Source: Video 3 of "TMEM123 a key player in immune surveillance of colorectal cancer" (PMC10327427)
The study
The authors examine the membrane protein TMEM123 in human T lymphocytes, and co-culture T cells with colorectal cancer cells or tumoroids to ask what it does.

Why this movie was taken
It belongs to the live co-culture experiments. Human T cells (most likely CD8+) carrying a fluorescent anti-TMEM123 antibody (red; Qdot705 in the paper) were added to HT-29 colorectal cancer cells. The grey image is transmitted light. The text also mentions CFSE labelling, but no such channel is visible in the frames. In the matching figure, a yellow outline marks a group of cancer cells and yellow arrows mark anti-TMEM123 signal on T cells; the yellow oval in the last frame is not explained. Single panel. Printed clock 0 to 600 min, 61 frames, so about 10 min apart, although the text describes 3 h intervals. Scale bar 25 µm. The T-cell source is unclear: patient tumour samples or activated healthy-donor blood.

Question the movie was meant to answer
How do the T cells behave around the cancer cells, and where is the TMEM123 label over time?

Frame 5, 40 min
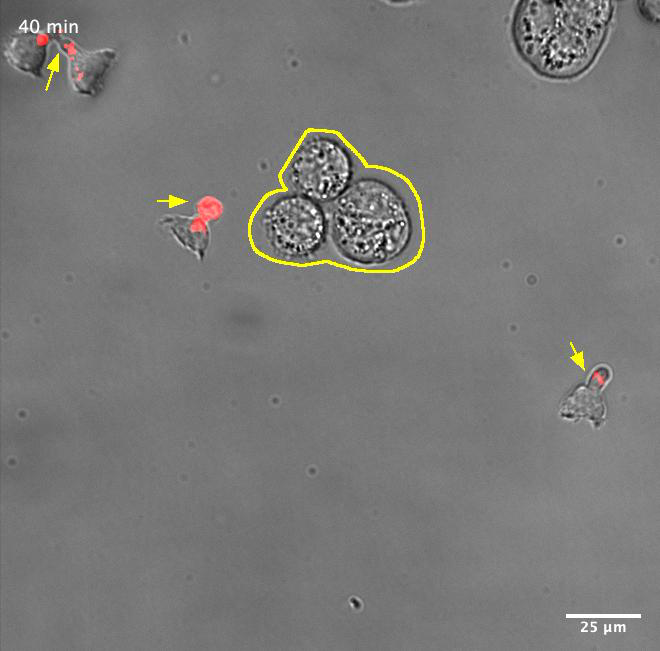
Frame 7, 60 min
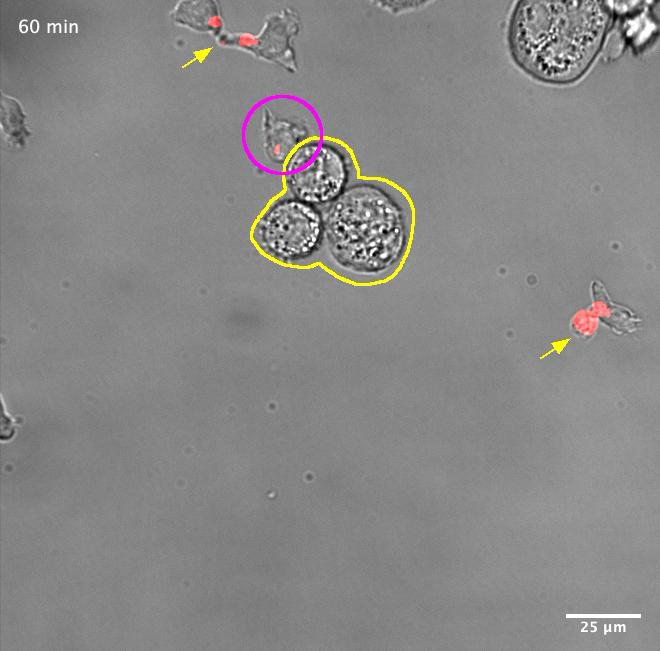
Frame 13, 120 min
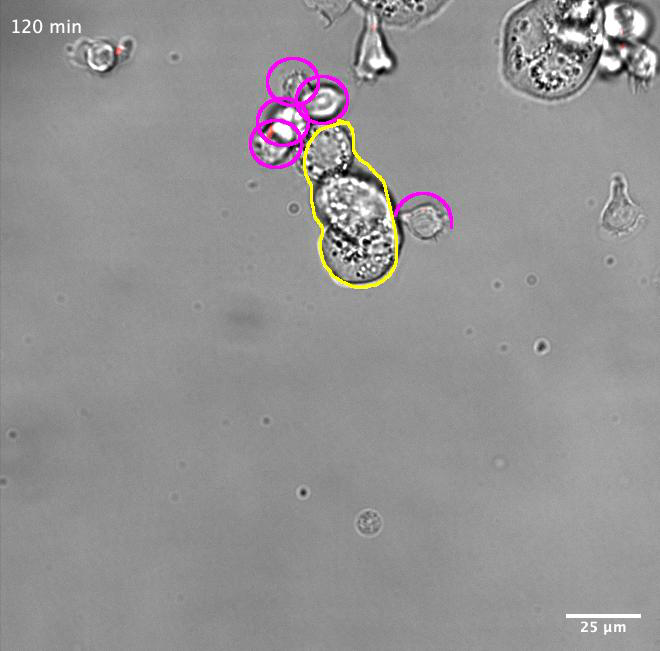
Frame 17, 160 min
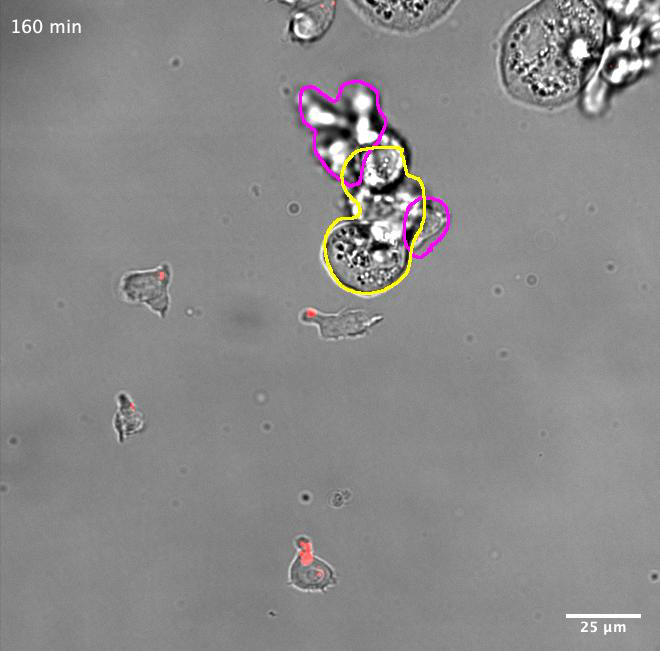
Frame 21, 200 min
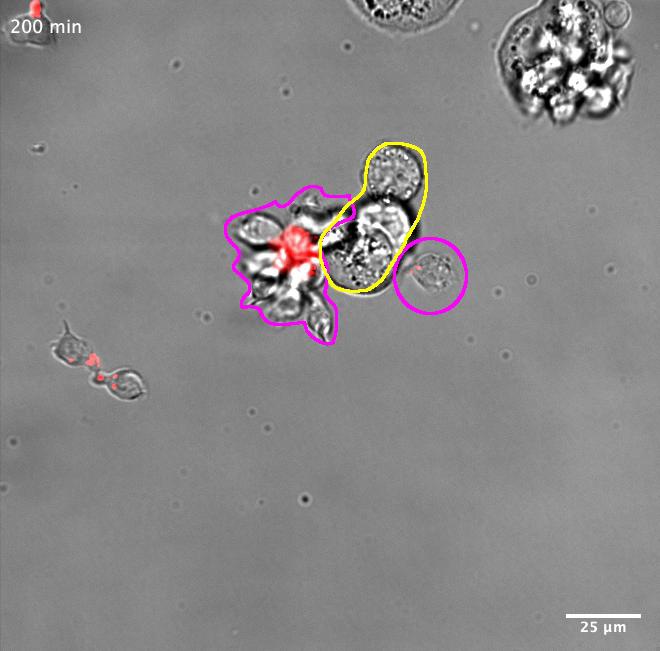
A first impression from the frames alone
T cells join tail-to-tail into rosettes with a shared TMEM123 hub and ruffled fronts pointing outward. Seen: TMEM123-rich narrow ends meet at one centre with bodies radiating outward in the docked rosette (frames 9-28), a free trio (30-35) and separate pairs (5-7, 21, 59). The arrangement recurs on and off the tumour, so cancer contact is not needed to form it. Established: uropods concentrate mucin-like and adhesion proteins and can mediate lymphocyte aggregation. Inference: TMEM123 may take part in, or just ride in, a uropod-to-uropod junction. This is more specific than the tumour-contact label the background suggests. Bivalent antibody could create or stabilise the junctions.

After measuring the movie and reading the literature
T cells join by their TMEM123-labelled tails
In this film 9 of 17 scored groups of free human T cells touched by their narrow rear ends, away from cancer cells, but in the pairs and the trio most of the TMEM123 label sat back from the contact point, so the film does not show that TMEM123 is the glue.

The tests that would give a cause (Fab, isotype or no antibody, TMEM123 silencing, ICAM-1/LFA-1 blockade, 3D imaging) cannot be run on these movies. What follows is about arrangement only, in one field of view.

Activated T cells have a spreading front and a narrow rear tail, the uropod, rich in adhesion molecules. The first reader proposed that T cells here join by those tails into rosettes with a shared TMEM123 centre.

The tail joining is seen. Of 17 free T-cell groups scored by eye and unblinded, nine were tail to tail, four were not and four were ambiguous. They include pairs, two quartets and a trio, with no cancer cell at the joint. The trio stays grouped for 50 min, spiky ends outward, but its tails have gaps in some frames, and it then disperses. In the rosette docked on HT-29 cells, red is central in nine of ten measurable frames from 180 to 280 min, yet no hub is visible at 140-160 min and the out-of-focus cells hide the individual joints.

The shared hub is mostly not seen in the small groups. Within 3 um of the joint lies 12% of nearby red area in pairs, 19% in the trio (almost all from one frame) and 36% in the quartets. In Video 4, which repeats the narrow-end pair and trio, 0-12% of red overlaps the membrane stain. One pair joins without visible red. The simplest inference is that labelled TMEM123 rides in the tail or its neck, partly internalized. Quartets keep a direct role possible. My movement test did not settle which end is the rear (5 or 9 of 11 links), so uropod identity rests on shape and the paper's ezrin staining.

The paper already places TMEM123 in uropod-like protrusions and credits it with lymphocyte clustering on cancer cells. Its Fig 6D shows narrow ends facing but discusses internalization. I found no count or statement of tail-to-tail orientation.

The behaviour is familiar: a review opened here says uropods mediate homotypic aggregation, HIV work shows uropod-preferring T-T contacts, and activated CD8 cells cluster through ICAM-1/LFA-1. Antibody crosslinking may contribute, since crosslinking other surface proteins polarizes T cells.

What is left as new is small: in this co-culture, TMEM123-labelled T cells join by their tails without a cancer cell at the joint, and the label mostly sits behind the contact in pairs and the trio.

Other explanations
1) Antibody crosslinking induces or stabilises the joints (about 12%). For: all labelled movies use the antibody; crosslinking LFA-1, ICAM-3 or CD43 is reported to induce T-cell polarization/migration. Against: only 12% of red within 3 um of joints in pairs; one joined pair without visible red; cells stained with anti-TMEM123 only after fixation also show it in protrusions or at one edge, although those cells had been stimulated with CM or CD3/CD28. Decisive test (Fab, isotype, no antibody) unavailable.
2) TMEM123 itself is the tail-tail adhesive (about 8%). For: red central in 2 of 2 quartet frames and 9 of 10 docked frames; silencing impairs adhesion and migration in the paper. Against: set-back label in pairs and trio; no T-T joint assay.
3) Chance contact or 2D overlap (about 5%). For: 4 of 17 other orientations, 4 ambiguous; docked rosette unresolved. Against: 9 of 17 is far above the roughly 6% expected if a uropod is about 25% of surface (figure); unblinded and non-independent, so no p value.
4) Daughter cells after division could explain a single pair, not quartets or a trio (inference; within the 5% above).

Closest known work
Nearest: PMC2276041 (passages opened), a review: the uropod 'may capture other leukocytes and mediate homotypic aggregation'. Same: uropod-mediated T-T aggregation. Left as new: only that TMEM123-labelled T cells in an HT-29 co-culture do it in tail-to-tail pairs, a trio and quartets, with label mostly set back.
PMC2965768 (passages opened): HIV-infected T cells contact T cells preferentially by uropods; polarized targets were contacted about equally at both ends, which differs from tail-tail here.
PMC6143661 (passages opened): activated CD8 T cells cluster through ICAM-1/LFA-1 in tumours and in vitro; the searched passages do not describe uropod orientation.
PMC7669268 (abstract only): T-cell swarming by chemokines, not tail joints.
PMC3619129, PMC3757496 (abstracts only): uropod composition, no TMEM123 mentioned.

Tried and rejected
Whole-component radial statistics: no separation of single cells from groups. Rear-end test by movement: 11 links, 5 of 11 and 9 of 11 by two vectors; inconclusive. 'Shared TMEM123 hub' as a general rule: came out against for pairs and trio, kept only for quartets and the docked rosette. Repeated frames: none, frame differences all non-zero. Video 4 as a crop of this movie: no match by eye at equal clock times. Outlines, arrows and the f29 cyan arrows are author annotation.

